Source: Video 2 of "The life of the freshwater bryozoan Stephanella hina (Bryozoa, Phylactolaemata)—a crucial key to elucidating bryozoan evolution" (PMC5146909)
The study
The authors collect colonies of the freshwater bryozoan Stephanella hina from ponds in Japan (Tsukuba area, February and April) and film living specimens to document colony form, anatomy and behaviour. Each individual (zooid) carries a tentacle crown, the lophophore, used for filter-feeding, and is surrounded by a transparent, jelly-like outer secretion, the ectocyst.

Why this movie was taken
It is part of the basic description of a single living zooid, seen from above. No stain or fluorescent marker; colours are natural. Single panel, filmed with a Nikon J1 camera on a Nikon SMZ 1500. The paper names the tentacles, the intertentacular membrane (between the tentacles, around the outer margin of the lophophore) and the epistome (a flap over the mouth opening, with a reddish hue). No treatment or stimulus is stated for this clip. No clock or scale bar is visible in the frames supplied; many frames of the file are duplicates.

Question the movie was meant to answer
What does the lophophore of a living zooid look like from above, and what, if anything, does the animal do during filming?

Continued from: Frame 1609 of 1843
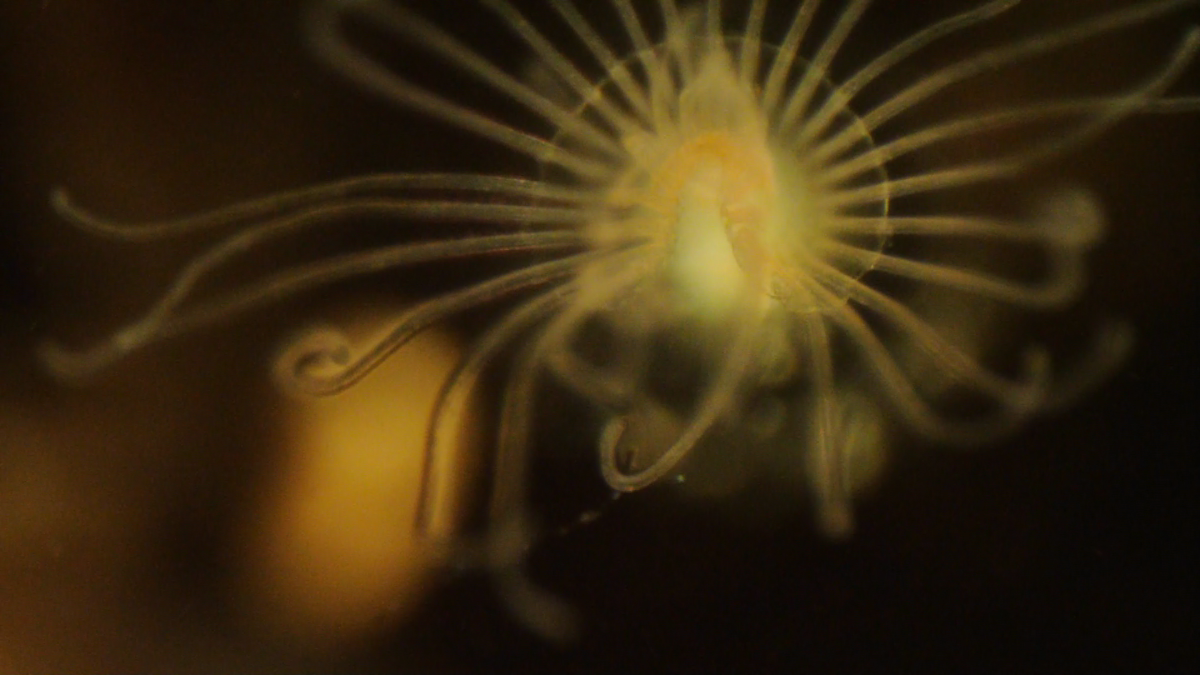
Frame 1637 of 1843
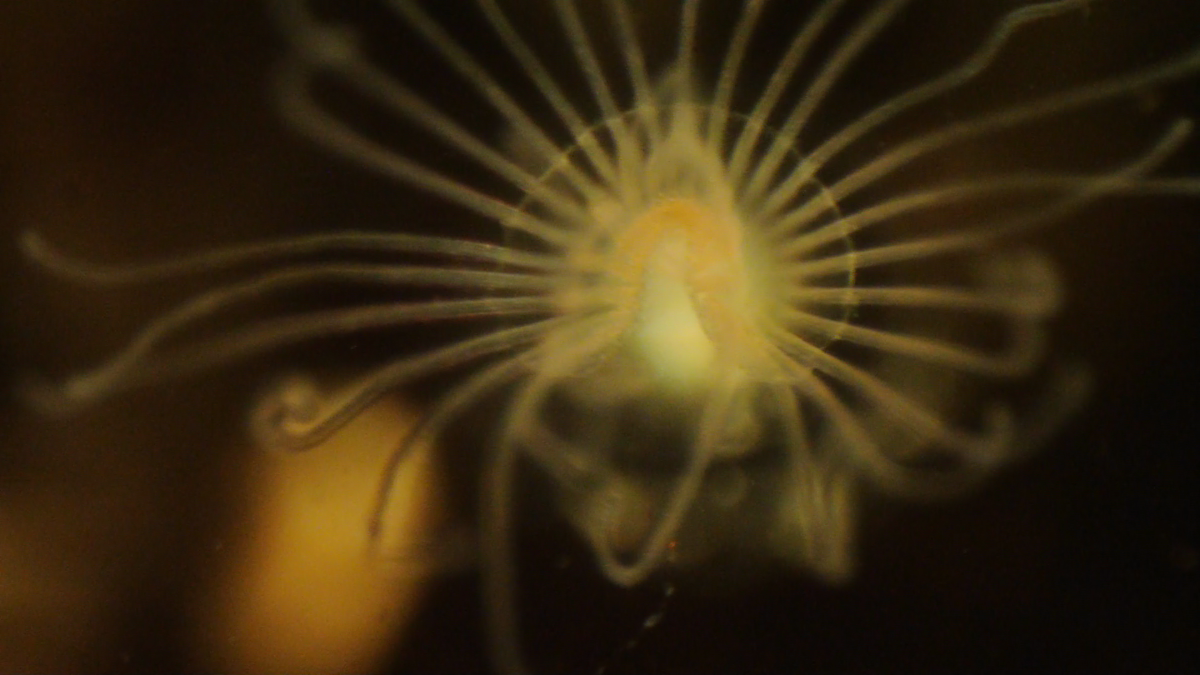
The zooid keeps its re-everted crown open and only leans slightly while adjusting a few tentacles. Most displacement is shared with the neighbouring body, so it belongs to the view or the whole specimen. Beyond that, the crown lags a little toward its oral side relative to the rounded bodies beneath, exposing more of them; a slight body-wall adjustment or parallax could explain this. The membrane margin keeps the same breadth, so the crown's spread is steady.

The anal-side hook relaxes late from a tight curl into a wider bend, while the spiral on the flank persists. Next to the spiral, another tentacle's visible shaft shortens, perhaps because its tip is bending or foreshortening. These unequal changes favour local tentacle muscle activity, though the lean contributes.

The particle string swings from beside the hook to trail beyond it, with one end still near the tentacle. That pivot suggests loose tethering, probably in mucus, more than free drift; water flow may be turning it. No particles are seen reaching the mouth.

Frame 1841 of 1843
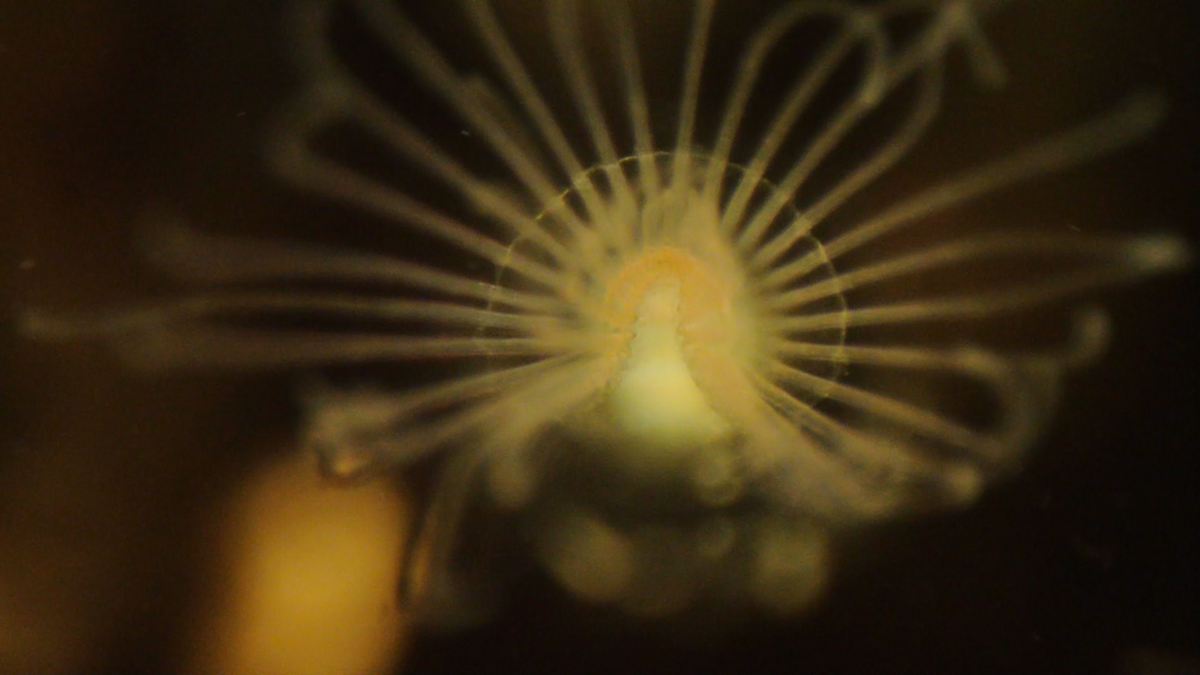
The zooid stays everted and draws its anal-side tentacles out toward both flanks, opening the space between the lophophore arms. The sweep is gradual: the hooked tentacle that hung over the rounded bodies joins a crowded bundle along one arm, and later the long tentacle on the other side bends toward the neighbour. More of the pale mass and rounded bodies is left uncovered. A lean may contribute, but the intertentacular membrane keeps nearly the same breadth on the oral side, so local tentacle bending probably accounts for much of it. On one oral flank, once fairly straight tentacles curl into broad, crossing loops, while many others hold their bends, which also favours separate muscle control.

The particle string moves sideways with the sweeping hook, then draws away from the flank and fades to a faint, blurred thread beyond the tentacle tips. If mucus held it, as I suggested, the tether was weak; tentacle movement or outflow could have carried it off. The epistome shows no clear flap movement, and no capture or swallowing is visible.

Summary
A phylactolaemate zooid feeds by holding a horseshoe-shaped tentacle crown in the water; in related species, coelomic pressure pushes it out and retractor muscles pull it in. Only frame numbers give timing, and duplicated frames make durations unreliable. From frame 1 to 469 the zooid stayed everted. Single tentacles bent independently, but the large rolls of the crown (249, 385) were shared with a neighbour and were probably pushes from water or contact out of view. At 473 an abrupt jolt swept the scene, and by 477 the crown had gone, probably by retraction. The zooid then stayed in, showing pale tissue beneath grain-bearing rings, probably ectocyst debris. Its tube swung over and back near 669–721, then about every 28 frames from about 1025 to 1433, while distant objects stayed nearly still. From about 953 the pale tissue changed shape, and by 1197 it showed fine parallel lines, probably folded tentacles. Between 1197 and 1425 a closed bundle pushed out past the rings despite the swinging. The tube swung upright by 1437, the crown opened by about 1525, and it remained open through 1841 while tentacles continued bending.

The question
The movie answers the question clearly for overall form and the main behaviour, but only partly for mechanism and feeding. Frames 1 and 1841 show the open horseshoe lophophore, its long tentacles, the scalloped edge of the intertentacular membrane, the reddish epistome at the bend and a pale mass, probably gut, between the arms. The zooid bends tentacles (1–233), withdraws completely (469–477), stays retracted (833) and re-everts as a bundle (1249–1425) before spreading (1437–1525). The withdrawal coincides with a strong jolt, so it was probably provoked, though the source is unseen. The sways cannot be read as spontaneous behaviour. Cilia are not resolved, no capture, swallowing or clear epistome flapping is seen, and muscles and pressure are inferred.

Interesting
First, hooked tentacle tips persisted while the whole crown was swung about, and similar curls returned after re-eversion, while single tentacles bent independently. This suggests a habitual posture under local muscle control; confidence is moderate, since surface contact is possible. Side-view filming in deep water, then with muscle relaxant, would test this.

Second, withdrawal took about eight frames, whereas eversion took hundreds and had stages: tissue rearranged, a closed bundle emerged, and strands freed on one side before the crown opened. Fast retractors and slower hydraulic extension would explain this. The sequence is fairly certain, the mechanism less so. High-speed side views with original timestamps, combined with muscle staining or coelomic pressure measurements, would help.

Third, the zooid rode out several sways and re-everted while still being rocked, yet withdrew at the strongest jolt; a neighbour swept by the same jolt stayed out. The study's own shaking clip is described as showing polypides shaken without retraction. Retraction may therefore need a strong stimulus, with thresholds set zooid by zooid, but confidence is low because the forces are unknown and unequal. Touching one identified zooid, or pulsing water over it, at graded strengths while filming its colony mates would test this.

